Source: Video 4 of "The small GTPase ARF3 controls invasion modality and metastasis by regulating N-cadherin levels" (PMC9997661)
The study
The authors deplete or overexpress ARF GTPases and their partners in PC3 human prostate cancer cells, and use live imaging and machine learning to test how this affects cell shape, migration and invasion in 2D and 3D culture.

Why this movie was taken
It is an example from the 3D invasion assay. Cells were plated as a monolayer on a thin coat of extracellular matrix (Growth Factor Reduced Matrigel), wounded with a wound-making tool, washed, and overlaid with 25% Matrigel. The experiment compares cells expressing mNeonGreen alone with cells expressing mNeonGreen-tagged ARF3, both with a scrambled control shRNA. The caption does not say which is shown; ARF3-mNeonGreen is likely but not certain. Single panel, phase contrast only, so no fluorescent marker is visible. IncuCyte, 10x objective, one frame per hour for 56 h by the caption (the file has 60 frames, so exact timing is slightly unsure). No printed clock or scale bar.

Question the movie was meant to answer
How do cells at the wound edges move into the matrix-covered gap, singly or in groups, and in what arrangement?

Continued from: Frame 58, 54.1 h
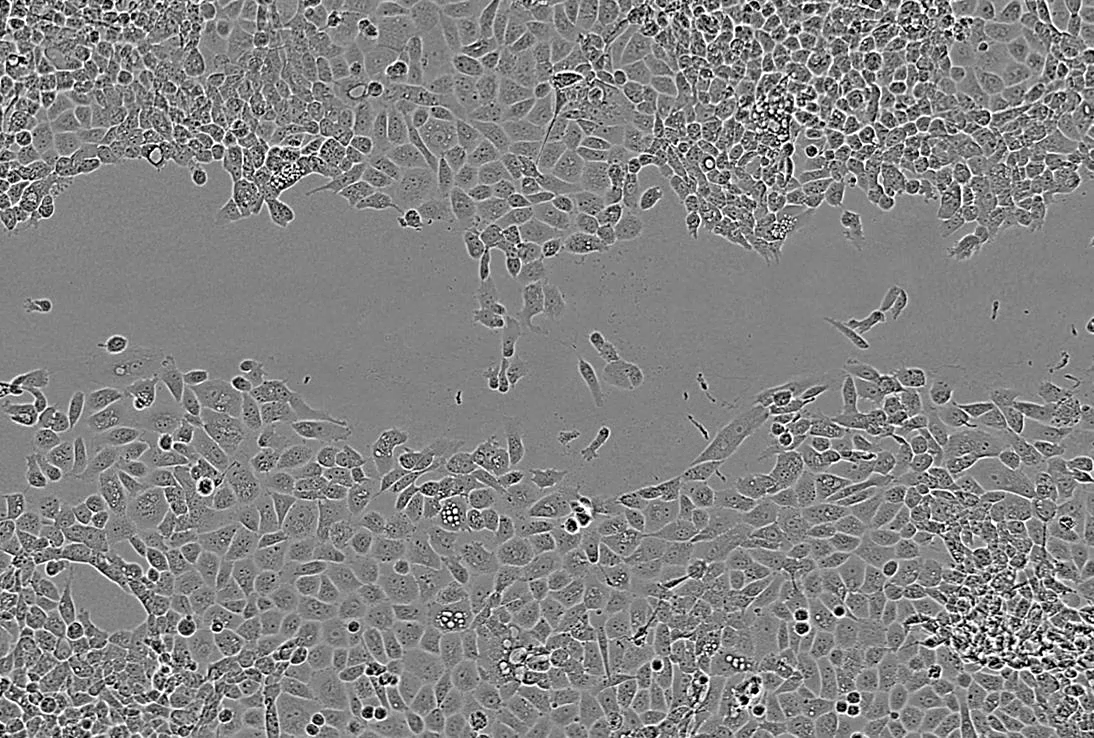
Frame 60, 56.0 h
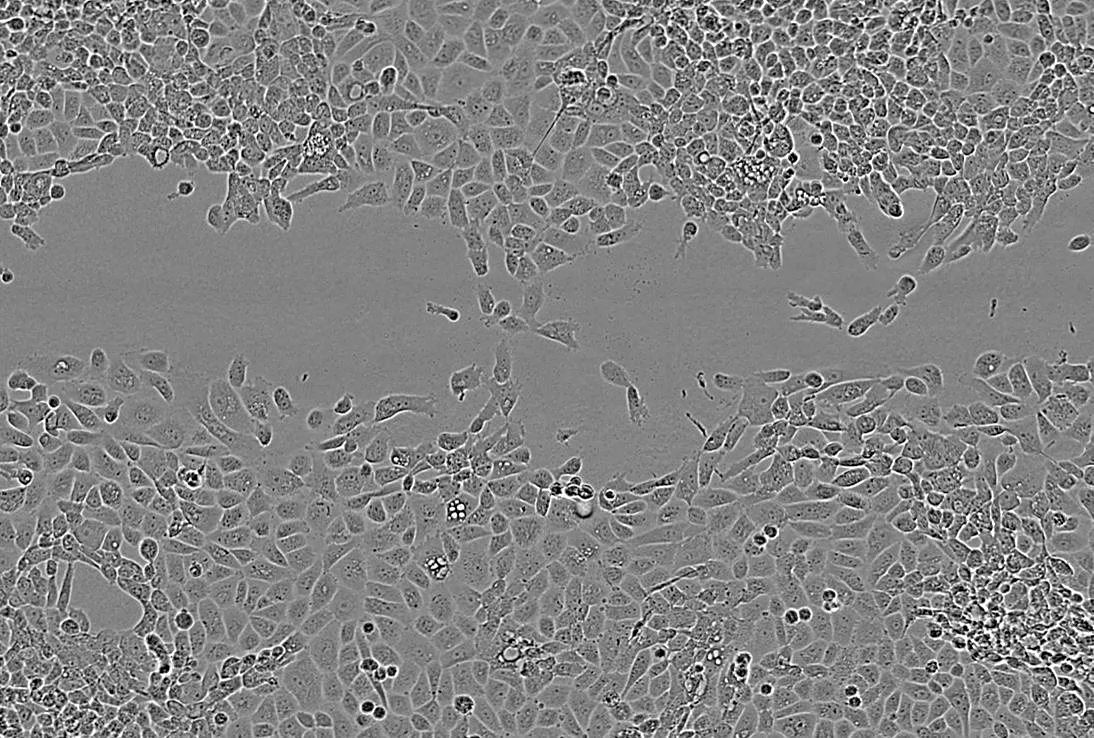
The opposing populations now come close to bridging the gap, still without closing it. The lower sheet's middle lobe sends cells outward: a compact cell lies between lobe and upper chain at 55.1 h, and by 56.0 h elongated cells stack from the lobe almost to the chain's tip. Some may be former chain cells changing sides, and contact is uncertain. The chain's other tip cells draw back and regroup, while one cell is left to the side.

Elsewhere, mid-gap cells regroup between frames, and by 56.0 h some form a broken file toward an elongated upper-front cell. The mid-gap cluster nearer the bundle does not hold: it loses cells and is a joined pair by 56.0 h, turned to a new direction, so even a small group keeps only some of its junctions.

The lower bundle spreads into a broad front with many cells aligned along its edge, and the large bay persists. Over the whole movie, invasion is predominantly collective but loosely held: chains break and re-form, cells change groups, and sideways filling consolidates gains. This alone cannot establish an ARF3 effect.

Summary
PC3 cells invade the matrix-covered gap by extending protrusions, probably pulling neighbours through junctions that readily break and re-form, and filling in behind. At 0 h the fronts were nearly straight and many border cells were compact. Edge cells elongated over the first hours, and by 7.6–12.3 h the lower sheet sent out a spindle-led chain and a broader bulge. By 23.7 h its oblique chains were wide-based. The upper front formed a clear chain at 27.5 h, but its tip group detached by 30.4 h. From about 34 to 45 h, released cells travelled along the gap, while others rejoined sheets or bridged pockets. Leaders changed repeatedly, and some stranded cells were recruited. By 56.0 h the lower sheet had become a broad, deeply advanced front and the upper sheet had gained less; scattered groups nearly bridged the remaining gap, about a quarter of its starting area. Cell division accompanied the advance, including within a chain (9.5–10.4 h) and at a bulge's tip (27.5–28.5 h). Adhesion, traction and matrix remodelling are inferred, since phase contrast shows none of them directly. Loose links fit other work: PC3 cells move more efficiently in Matrigel as N-cadherin-dependent groups but lack α-catenin, whose return strengthens adhesion and stops them moving [PMC3554680].

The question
The movie answers this partly. Cells enter mainly in groups, as leader-headed chains and broader lobes, while singles and small groups repeatedly detach and often rejoin. Chains are clear at 23.7 and 44.6 h, a detached group at 31.3 h, and broad fronts with loose mid-gap groups at 56.0 h. Chains run obliquely or along the gap as well as across it, and sideways filling turns them into sheet. In the same study's chain-led example, thin strands cross a gap that is still about 70% open at the equivalent frame, so broad filling is what sets this movie apart. Stranded cells inflate both apparent single-cell invasion and front advance. Hourly frames leave some identities uncertain, and one focal plane cannot show whether cells pass through the gel or beneath it. Without labelled conditions, no ARF3 effect can be judged.

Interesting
1. The lower sheet advances a little over twice as far as the upper (median fronts, 0.0 versus 56.0 h). Recruitment of stranded cells, local density or uneven matrix could explain this. I am confident of the asymmetry, not its cause. Repeat wells with matrix thickness mapped, the sheets labelled differently and stranded cells removed would separate these.

2. Part of a lower-sheet bay stays cell-free to 56.0 h although cells enclose it and migrate beyond it. It is not static: a cell strand divides it by 44.6 h, and its remaining main space is about a quarter of the area enclosed at 37.0 h. Poor matrix there, or tension along its rim, could slow filling. Slow closure is clear; mechanism is a guess. Imaging labelled matrix and laser-cutting the rim would distinguish them.

3. Vacuole-rich cells migrate, sometimes lead (23.7 and 44.6 h) and probably divide (28.5 h), so vacuolation need not mean dying. The vacuoles could be macropinosomes, swollen endolysosomes or engulfed cells; an ARF link is speculative. Migration is clear, vacuole identity unknown. Dextran uptake, LAMP1 staining and comparison with mNeonGreen-only cells would test this.

